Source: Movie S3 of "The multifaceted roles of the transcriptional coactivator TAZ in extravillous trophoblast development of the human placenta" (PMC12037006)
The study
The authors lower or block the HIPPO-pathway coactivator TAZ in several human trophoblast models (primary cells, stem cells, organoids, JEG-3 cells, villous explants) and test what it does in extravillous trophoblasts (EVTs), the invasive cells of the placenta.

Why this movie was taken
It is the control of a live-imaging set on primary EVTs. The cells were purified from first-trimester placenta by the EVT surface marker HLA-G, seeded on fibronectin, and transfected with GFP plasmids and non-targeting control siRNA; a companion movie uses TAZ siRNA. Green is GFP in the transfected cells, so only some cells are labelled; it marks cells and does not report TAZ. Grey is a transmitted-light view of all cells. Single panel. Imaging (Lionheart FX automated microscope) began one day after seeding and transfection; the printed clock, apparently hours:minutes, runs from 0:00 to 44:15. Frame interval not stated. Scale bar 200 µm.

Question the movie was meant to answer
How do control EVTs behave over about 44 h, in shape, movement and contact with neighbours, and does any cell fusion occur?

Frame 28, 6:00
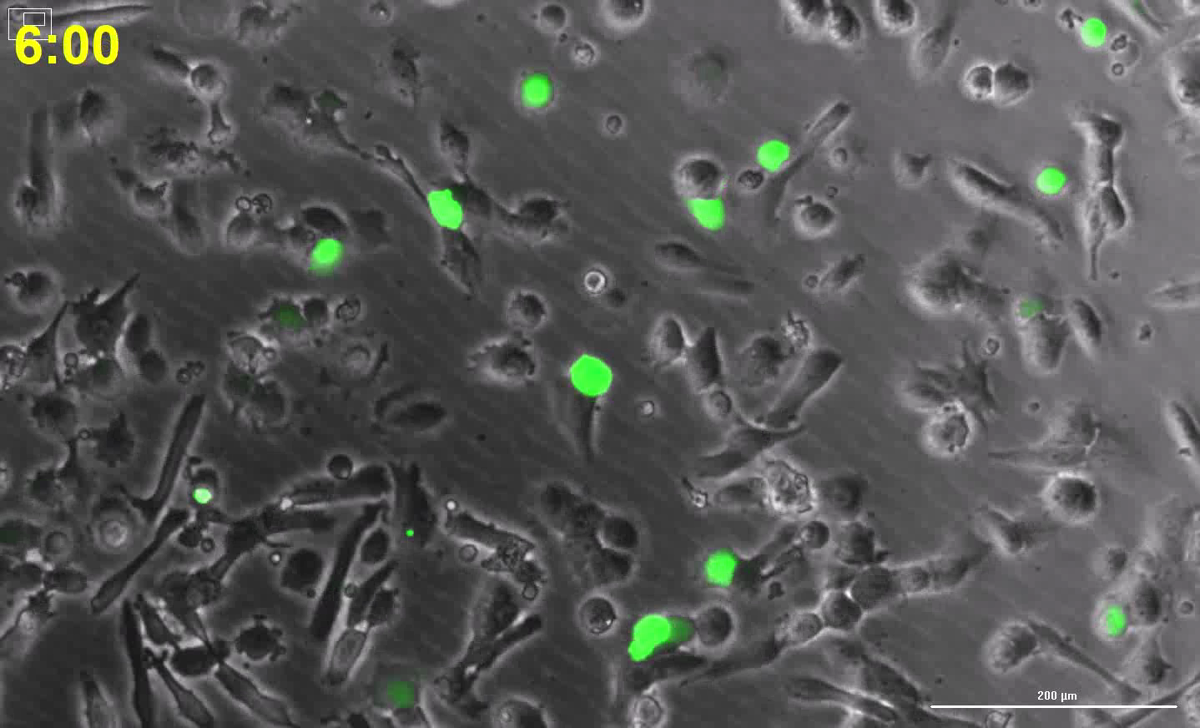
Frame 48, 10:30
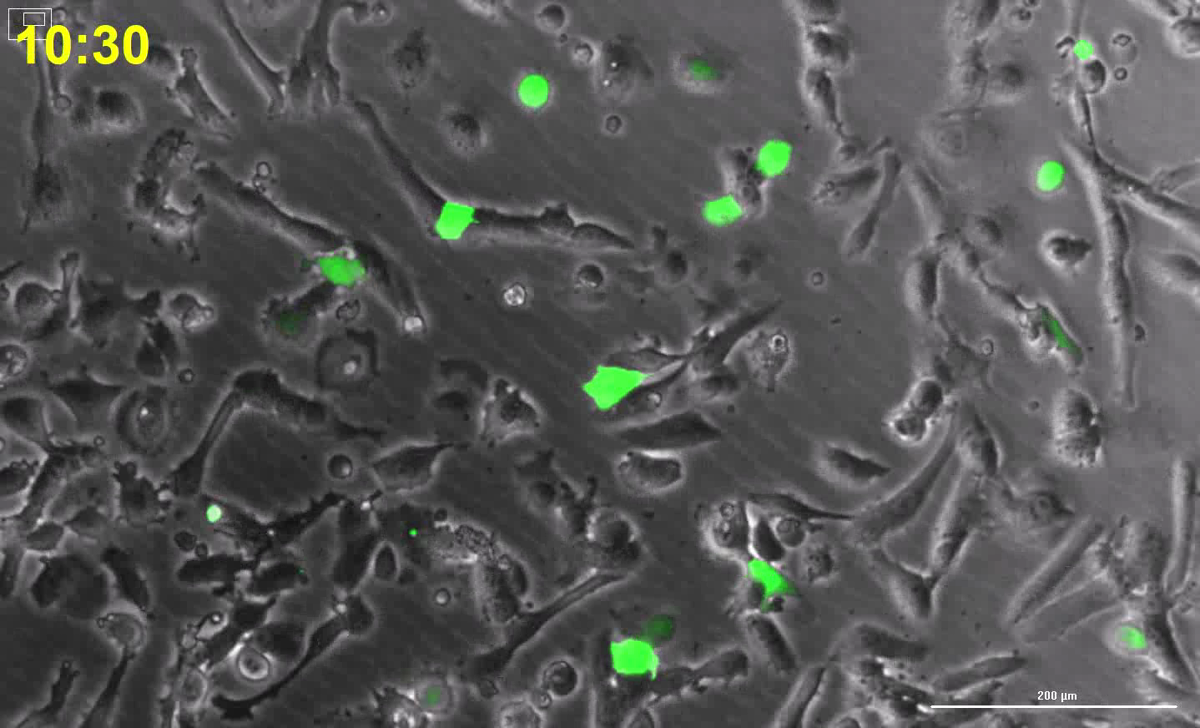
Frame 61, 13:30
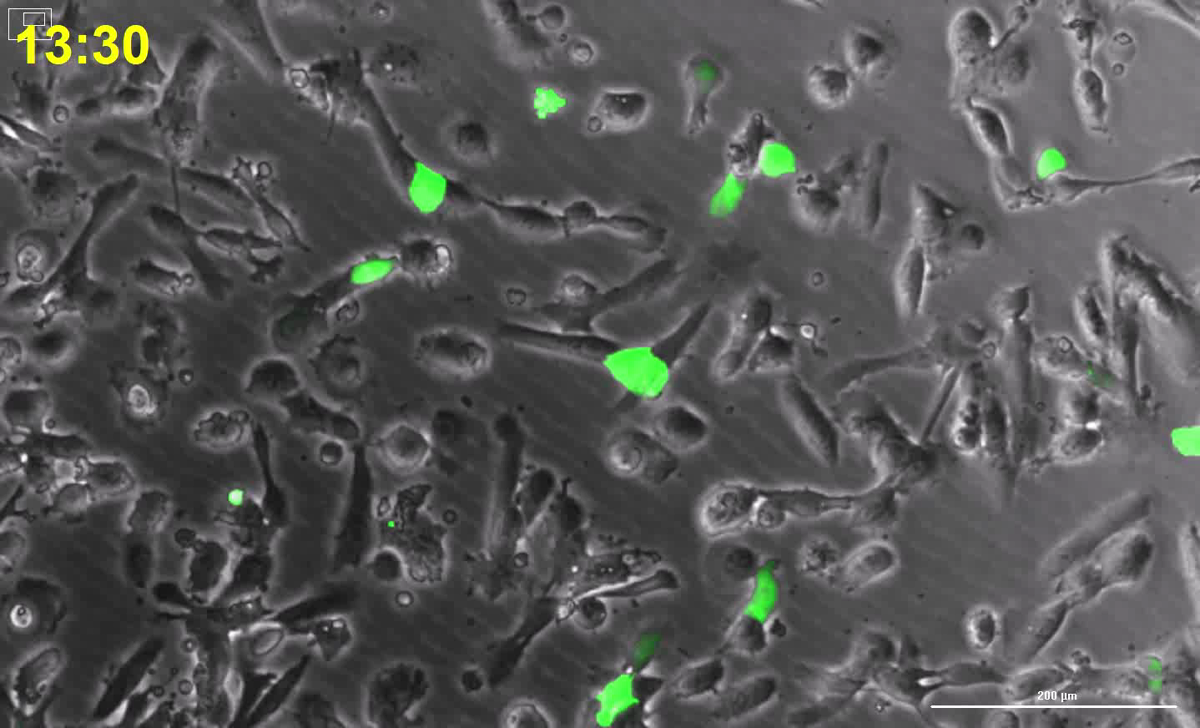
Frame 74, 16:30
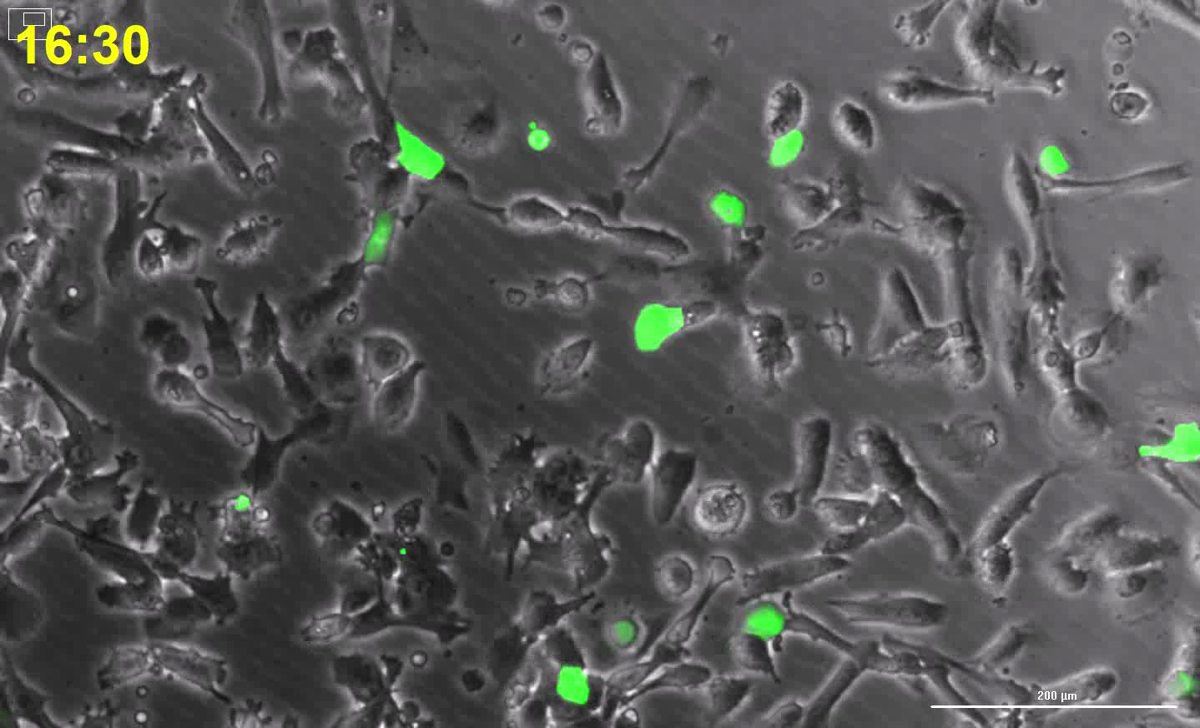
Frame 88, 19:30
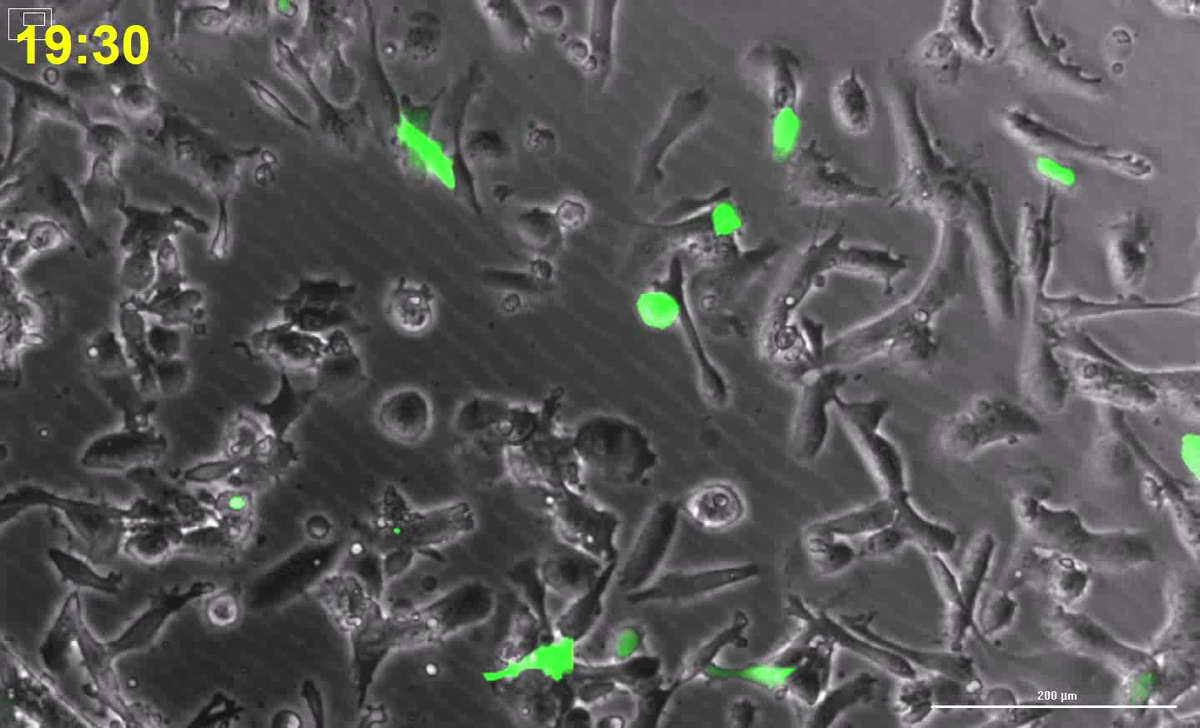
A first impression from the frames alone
A round cell with vesicle- or cell-like inclusions stays almost in place for about 26 h, then neighbours gather around it. Seen: in nearly every close-up from 2:15 to about 28:30, a round, bright-rimmed cell holding one or more smaller round bodies sits within a few tens of micrometres of one place, while neighbours crawl past. Around 24:00 it shows a clear ring inside a larger outline. Compact cells then sit against it, and a strand junction occupies the same area by 31:30. The notes do not follow it. Inference: it could be a long-lived cell-in-cell structure (entosis or engulfment), a vacuolated or senescent giant EVT, or a multinucleated cell formed before imaging. An immobile cell might also act as an anchor for a network node. Several different cells occupying the same spot remains possible.

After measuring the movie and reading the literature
A slow round cell carrying a small bead
One round placental cell can be followed for about 37 hours and hardly moves for 25 of them; without depth imaging we cannot tell whether the small ring seen in it lies inside or on top, but the ring is at the cell's edge in 18 of 51 images, so a bead of debris or a blood cell on the surface is a little more likely than anything swallowed, and no lasting network node forms there.

The deciding test, depth imaging with membrane and DNA dyes, is not available, so whether the 'inclusion' is inside the cell cannot be told from this movie. What follows concerns one cell in one movie.

In this control culture, round extravillous trophoblasts become spindle-shaped and join strands over 44 h. The first reader noticed a round cell that seemed to hold smaller bodies and stay put, and proposed entosis, a giant or multinucleated cell, or a network anchor.

The cell is real and appears to be a single cell. The file has 60 distinct images at 45 min intervals, and it can be followed in 51 of them, to 37:30, with a weaker link near 9 h. It is not still from the start: it moves 98 µm in the first 11 h, then keeps within 28 µm from 11.25 to 36 h. Three of 13 tracked GFP cells were about as still in their quietest 12 h, so slowness alone is ordinary.

The inner body is a ring about 10 µm wide. It hangs on the rim at 0:00, moves over the cell, reaches the edge at 9:00-11:15, lies centrally at 21-26 h and sits at the left edge after 30:45. Against an automatic outline it is over the edge in 4 of 51 images, tangent in 14 and within in 33. The 18 edge images, and free rings of the same look on the substrate, slightly favour a blood cell or fragment stuck on the surface. The 33 images within the outline, including most of an 18 h run, speak against it and leave uptake, a vacuole or a nucleus open. Swallowing of a whole trophoblast is unlikely because the ring is so small. Cells were made by digesting placenta, so carried-over fragments are plausible, but the body's identity is inferred.

Neighbours press against the cell at 24-29 h. Surrounding coverage rises from 0.46 to 0.82 and falls to 0.56 by 31.5 h, then returns to 0.70-0.79. The original spot is largely bare at 44 h. This one case gives no support for anchoring and cannot test it in general.

No clear repeat was seen in the other four movies, which were only sampled. A still dark clump in the TAZ-siRNA movie is probably dead material.

The paper uses this movie, and its stills in Fig. S5F, only to show contact without fusion. The nearest opened paper shows mouse trophoblast ingesting erythrocytes (PMC1215515). I rate the inclusion as a probable projection artefact on an ordinary slow cell.

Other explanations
1. Uptake of a small body and later movement to the edge or release (0.20). For: rim at 0:00, within for about 18 h, edge after 30:45. Against: no visible digestion; more steps needed.
2. Vacuole, or nucleus with nucleolus, in a senescent or polyploid EVT (0.20). For: polyploid, senescent EVTs are known (PMC8446284); the central ring at 24-26 h would fit. Against: the edge positions early and late. No DNA stain.
3. Entosis of a whole EVT (0.05). Against: the ring is about 10 µm wide and neighbouring EVTs are tens of µm.
4. Different cells passing through: unlikely after viewing all images, though the 8.25-9.0 h link (about 31 px move) is weak.
5. Network anchor: not supported in this one case. Neighbours touch it at 24-29 h, but surrounding coverage falls back by 31.5 h and the spot is largely bare at 44 h. Against this reading, annulus coverage is 0.70-0.79 later on, and the cell's own fate after 37.5 h, inside a cluster, is unknown.
6. Stage drift: registration mostly below 3 px until about 17 h, unreliable later.

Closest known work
Nearest opened: PMC1215515 (passages): cultured mouse trophoblast giant cells take up added erythrocytes, counted by microscopy. Same: trophoblast with small round bodies. Different: mouse, deliberate feeding, ultrastructure shows uptake. Left as new here: only a 37 h time course of one human cell with a small body whose depth is unknown.
PMC8446284 (passages): EVTs are polyploid and senescent; no live imaging or inclusions.
PMC3909387 (opened, word search for erythrocytes or debris gave no match).
PMC3409234, PMC10190626, PMC9816111 (not opened, abstract openings): engulfment or entosis in other cell types. Searches for EVT entosis and stationary EVTs in networks gave no direct match in the results returned.

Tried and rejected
My first wording, that the ring repeatedly goes outside the cell, was narrowed after the all-image count: 4 of 51 over the edge, 14 tangent, 33 within. The automatic outline follows different contours in different images (inner rim, outer halo), so the count is approximate. A still-patch census (140 and 67 tracks) did not isolate the target and is not used. Automatic ring fits sometimes hit their limits. Drift registration fails once cells fill the strip. Other round cells in S3 viewed at fixed spots gave no second case. The S4 clump is not counted.

